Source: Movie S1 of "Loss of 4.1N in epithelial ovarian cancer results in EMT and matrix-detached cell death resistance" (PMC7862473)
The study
The authors compare human ovarian cancer cell lines with and without 4.1N (SKOV3 and A2780), both attached and detached from a substrate, and test what 4.1N does to their movement, survival and behaviour.

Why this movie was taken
To follow live cells after loss of attachment. By the text and figure legend, these are SKOV3 KO cells, in which 4.1N was knocked out with CRISPR, kept in suspension in wells coated with poly-HEMA, which stops cells sticking to the bottom. The frames are a single greyscale panel that looks like transmitted light, with no fluorescent marker evident. The paper states one image every 10 min for 24 h at 37 °C; this file has only 7 frames, so its real interval and the time since detachment are unsure. No clock, labels or scale bar.

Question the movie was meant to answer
How do detached cells lacking 4.1N behave over time, individually and in relation to their neighbours?

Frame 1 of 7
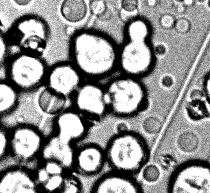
These are SKOV3 ovarian cancer cells without 4.1N, a member of the 4.1 family that ties membrane proteins to the cortex. Its own spectrin-actin-binding domain binds neither spectrin nor actin, so the tie probably runs through its other domains and partners (PMC8473747). Attached epithelial cells receive survival signals through integrins. When poly-HEMA denies them a grip, cortical tension pulls cells round, and many epithelial cells then die by anoikis. Cells shed into the abdomen by ovarian tumours face the same problem. Cadherin contacts can offset the loss by holding neighbours together. In other epithelial cancers, detached cells can also push into one another, a process called entosis (PMC12524069). The movie tests which of these fates follows when 4.1N is missing.

At this moment, most cells are rounded, strongly refractile and smooth-edged, as expected of intact cells without spread adhesions. Many sit singly, but a loose group touches side by side. Near its centre, a rounded cell joins an irregular neighbour through a narrowed neck; this could be two adhering cells, an early invasion, a late division or one cell with a large bleb. A similar two-lobed form lies at the group's edge. A cluster of small lobes below the central pair may be a blebbing or fragmenting cell. The pale, low-contrast round bodies could be dead cells, shed vesicles or features of the coated dish. One frame cannot settle these alternatives.

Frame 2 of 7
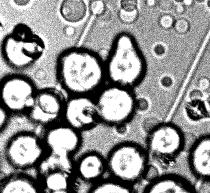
The pair at the group's edge is drawing together. Its narrow waist has gone, and the small lobe now tapers into the larger one as a single pear-shaped outline. Actomyosin contraction could do this in several ways: a cell pushing into its neighbour (early entosis), a large bleb being pulled back, or daughters of a failed division rejoining. No internalised cell or surrounding vacuole is visible yet, so entosis remains a candidate.

The central pair keeps its neck, so its attachment lasts, though its irregular partner is still deforming. Below it, the small lobes have given way to one rounded body, which fits bleb reshaping better than steady fragmentation, if it is the same cell.

The cells shift together past the pale bodies, which stay put, as poorly anchored cells would if carried by fluid, and the upper cells pack closer. The ring now inside one left-hand cell is probably a pale body it drifted over, not an engulfed cell.

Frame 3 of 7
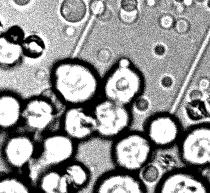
The pear-shaped cell rounds up and makes contact with the cell below it. In the last frame a full dark border separated the two; now a grey, low-contrast junction bridges them, as when two rounded cells press together or adhere, perhaps through cadherins. The pear cell's tapered lobe has largely gone into a rounder body. Bleb retraction, fusion of failed-division daughters or early entosis could all do this. A bead at its tip and a ring within it look like a last lobe and an enclosed body, but pale bodies on the dish seen through the cell would look the same, so entosis gains no weight unless they travel with it.

The left-hand cell has lost its ring after moving, supporting overlap there. At upper left, a cell has likewise slid off one of its dark bodies.

The group is compacting. Upper cells move down while those to the right move up, so uniform drift no longer explains everything; adhesion or swirling fluid could.

The pear cell's new neighbour, a rounded cell now mottled, reaches an irregular partner on its other side. The partner's dark cleft is not good evidence of cortical remodelling, because a similar dark mark lay at the same place on the dish while the cell shifted. The necked central pair can no longer be followed as a pair: its rounded member remains with a pale tail, while its irregular member is not identifiable.

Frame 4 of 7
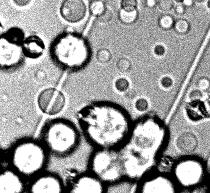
The detached cells move largely as a group, by more than the width of a typical cell, and the linked cells keep their contacts. The large cell, the pear-shaped cell, its rounded neighbour and the irregular partner travel about equally far with their arrangement intact, as do most cells beside them, so fluid drift probably carries them. The pear cell now lies broadly against the rounded cell, almost sharing one outline, while the irregular partner stays joined on the other side. Adhesion, perhaps cadherin-based, with cortical flattening could widen such a contact; early entosis is also possible.

The pear cell's "internal" ring and tip bead stayed behind as free round bodies when it moved, so neither shows engulfment or an absorbed lobe. The round patch now in that cell needs the same test.

The large cell has a newly ragged edge where the irregular partner's cleft lay before. Blebbing could roughen it, but a mark that stays in place while one cell replaces another is better explained by a stationary body distorting each in turn. No cell has clearly been internalised or died; another intact cell has entered above.

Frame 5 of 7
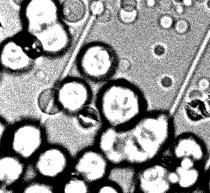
The detached cells gather into a tighter cluster, and the linked group turns and changes shape while keeping its contacts. The large cell moves farther than the pear-shaped cell and settles against the hollow between that cell and the irregular partner, and the single cell above has come down to touch the large cell's rim. Because cells from above and below converge unequally, simple uniform drift cannot explain the packing; swirling fluid plus adhesion probably can.

The pear cell and its rounded neighbour now share nearly one long outline, with a dark slit probably marking their remaining boundary. That fits a broadening adhesion, or early invasion, more than completed engulfment. The pear cell's patch has moved roughly with it but changed shape, so it may be a nucleus, vacuole or enclosed material.

The large cell's ragged edge was overlap, not blebbing: its outline is smooth now that it has cleared a stationary body. A joined pair enters at upper left. At lower right, a notched cell meets a body with small round lobes, possibly blebbing or fragmentation, but death is unproven.

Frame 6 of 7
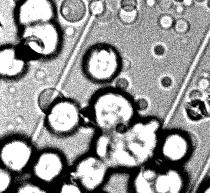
The linked cells hold together while two cells that were merely close separate. The upper single cell and its left neighbour drift apart until open fluid lies between them, whereas the upper cell stays beside the large cell. The large cell still rests against the central group; a grey, low-contrast area now widens part of the border between them. Closer contact, perhaps adhesion, could do this, but a stationary dark body lies in the same gap and distorts the border, so a new junction is not established. Another cell stays against the irregular partner.

The slit between the pear cell and the rounded cell persists and travels with them, so they still look like two apposed cells. The pear cell's patch moves too, favouring an internal structure, perhaps a nucleus or vacuole. Its edge has become scalloped. Blebbing is possible; a scratch reaches this edge, but the cell already lay across that scratch with a smoother outline, so the scratch alone explains it poorly. Dark round bodies exposed around the large cell were probably underneath, not expelled.

At lower right, the notched cell is smooth and round again and its neighbour's small bright lobes have gone. One pale lobe remains nearby. The notch was temporary, perhaps a neighbouring lobe pressing on or overlying it; reversible blebbing fits the neighbour better than progressive fragmentation. The upper-left pair now shows a clear dividing boundary.

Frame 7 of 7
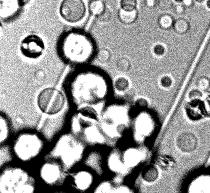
The detached cells are still clustering. The linked cells keep their contacts as the group is carried along, the upper single cell packs closer to the large cell, and the cell beside the pear-shaped cell narrows its gap. Flow probably brings them together, with adhesion, perhaps through cadherins, keeping them joined.

The slit between the pear cell and the rounded cell now appears as a longer, paler seam, which favours two flattened, apposed cells over completed engulfment. A dark crescent beside it resembles an entotic vacuole, but it lies where a stationary round body sat before, so it is probably overlap. The pear cell's scalloping has gone. It was therefore temporary: brief blebbing or distortion by features under the cell could explain it. At lower right, the remaining pale lobe stayed behind as a free body when its neighbour moved, so that lobe is no evidence of fragmentation. The lobes lost earlier left no body in their place, so reversible blebbing remains open.

One left-hand single cell can't be traced, though no neighbour has obviously enlarged. Over seven frames, these 4.1N-null cells mostly stay refractile and aggregate; entosis and anoikis remain unproven without membrane or death markers.

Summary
Ovarian epithelial cells lose integrin survival signalling on detachment. Cortical tension rounds them, and cadherin contacts can hold them together; in SKOV3 spheroids, for example, E-cadherin restored spheroid formation after another adhesion regulator was lost (PMC13307673). Fates known from other work include anoikis, clustering and entosis. Here, 4.1N-null SKOV3 cells are rounded and refractile in frame 1, some already touching. A two-lobed cell becomes one pear-shaped outline between frames 1 and 2 and rounds further by frame 3, when it first meets a neighbour without a dark border between them. By frame 4 the two lie broadly together. A large cell stays beside this group throughout, seated in its hollow by frame 5, and other cells pack around in frames 5–7. Flow probably brings cells together, while adhesion probably keeps contacts.

Elapsed time is unknown: seven frames 10 min apart would span 1 h, whereas frames sampled across 24 h would be about 4 h apart.

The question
Partly. Many detached 4.1N-null cells remain rounded and refractile, drift, and form groups. Frames 3–7 best show contacts forming, broadening and lasting. Not all proximity is adhesion: the upper single cell and its left neighbour touch rims in frame 5 and lie apart in frame 6, while the upper cell stays beside the large cell. Refractility suggests intact membranes but does not establish survival, and some cells leave view or cannot be traced, including a single cell lost in frame 7 and the irregular half of frame 1's necked central pair. No complete sequence shows a cell entering another and remaining inside, although the lobe lost between frames 1 and 2 and the broad contacts in frames 4–7 leave entosis possible. Without 4.1N-expressing cells for comparison, nothing here can be attributed to 4.1N loss.

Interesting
First, the pear cell's small lobe disappears by frame 2 without leaving a free body where it had been. The outline area falls only about 4%, which suits a lobe drawn into the main body better than one broken off. It could be early entosis, bleb retraction or failed-division daughters rejoining. I am fairly sure of the shape change, but not its cause. Two-colour cell mixing, membrane and DNA labels, and ROCK inhibition would help separate these.

Second, the pear cell and its neighbour touch from frame 3 and share a broad contact from frame 4, with a slit or seam between them in frames 5–7. Tension there may be low, as in compacting aggregates. Confidence is moderate for contact, low for mechanism; cadherin and myosin imaging, calcium removal and gentle shear would test it.

Third, stationary round bodies repeatedly mimic vacuoles, clefts and blebs: the ring and bead in frame 3, the cleft and ragged edge in frames 2–4, and the frame 7 crescent. They may be dead cells, vesicles or droplets, or features of the coated dish. Confidence in overlap is high, in identity low; confocal z-stacks, viability dyes and cell-free wells would distinguish them. Some brief lobes, as at lower right in frame 5, match no stationary body and may be real, reversible blebs.

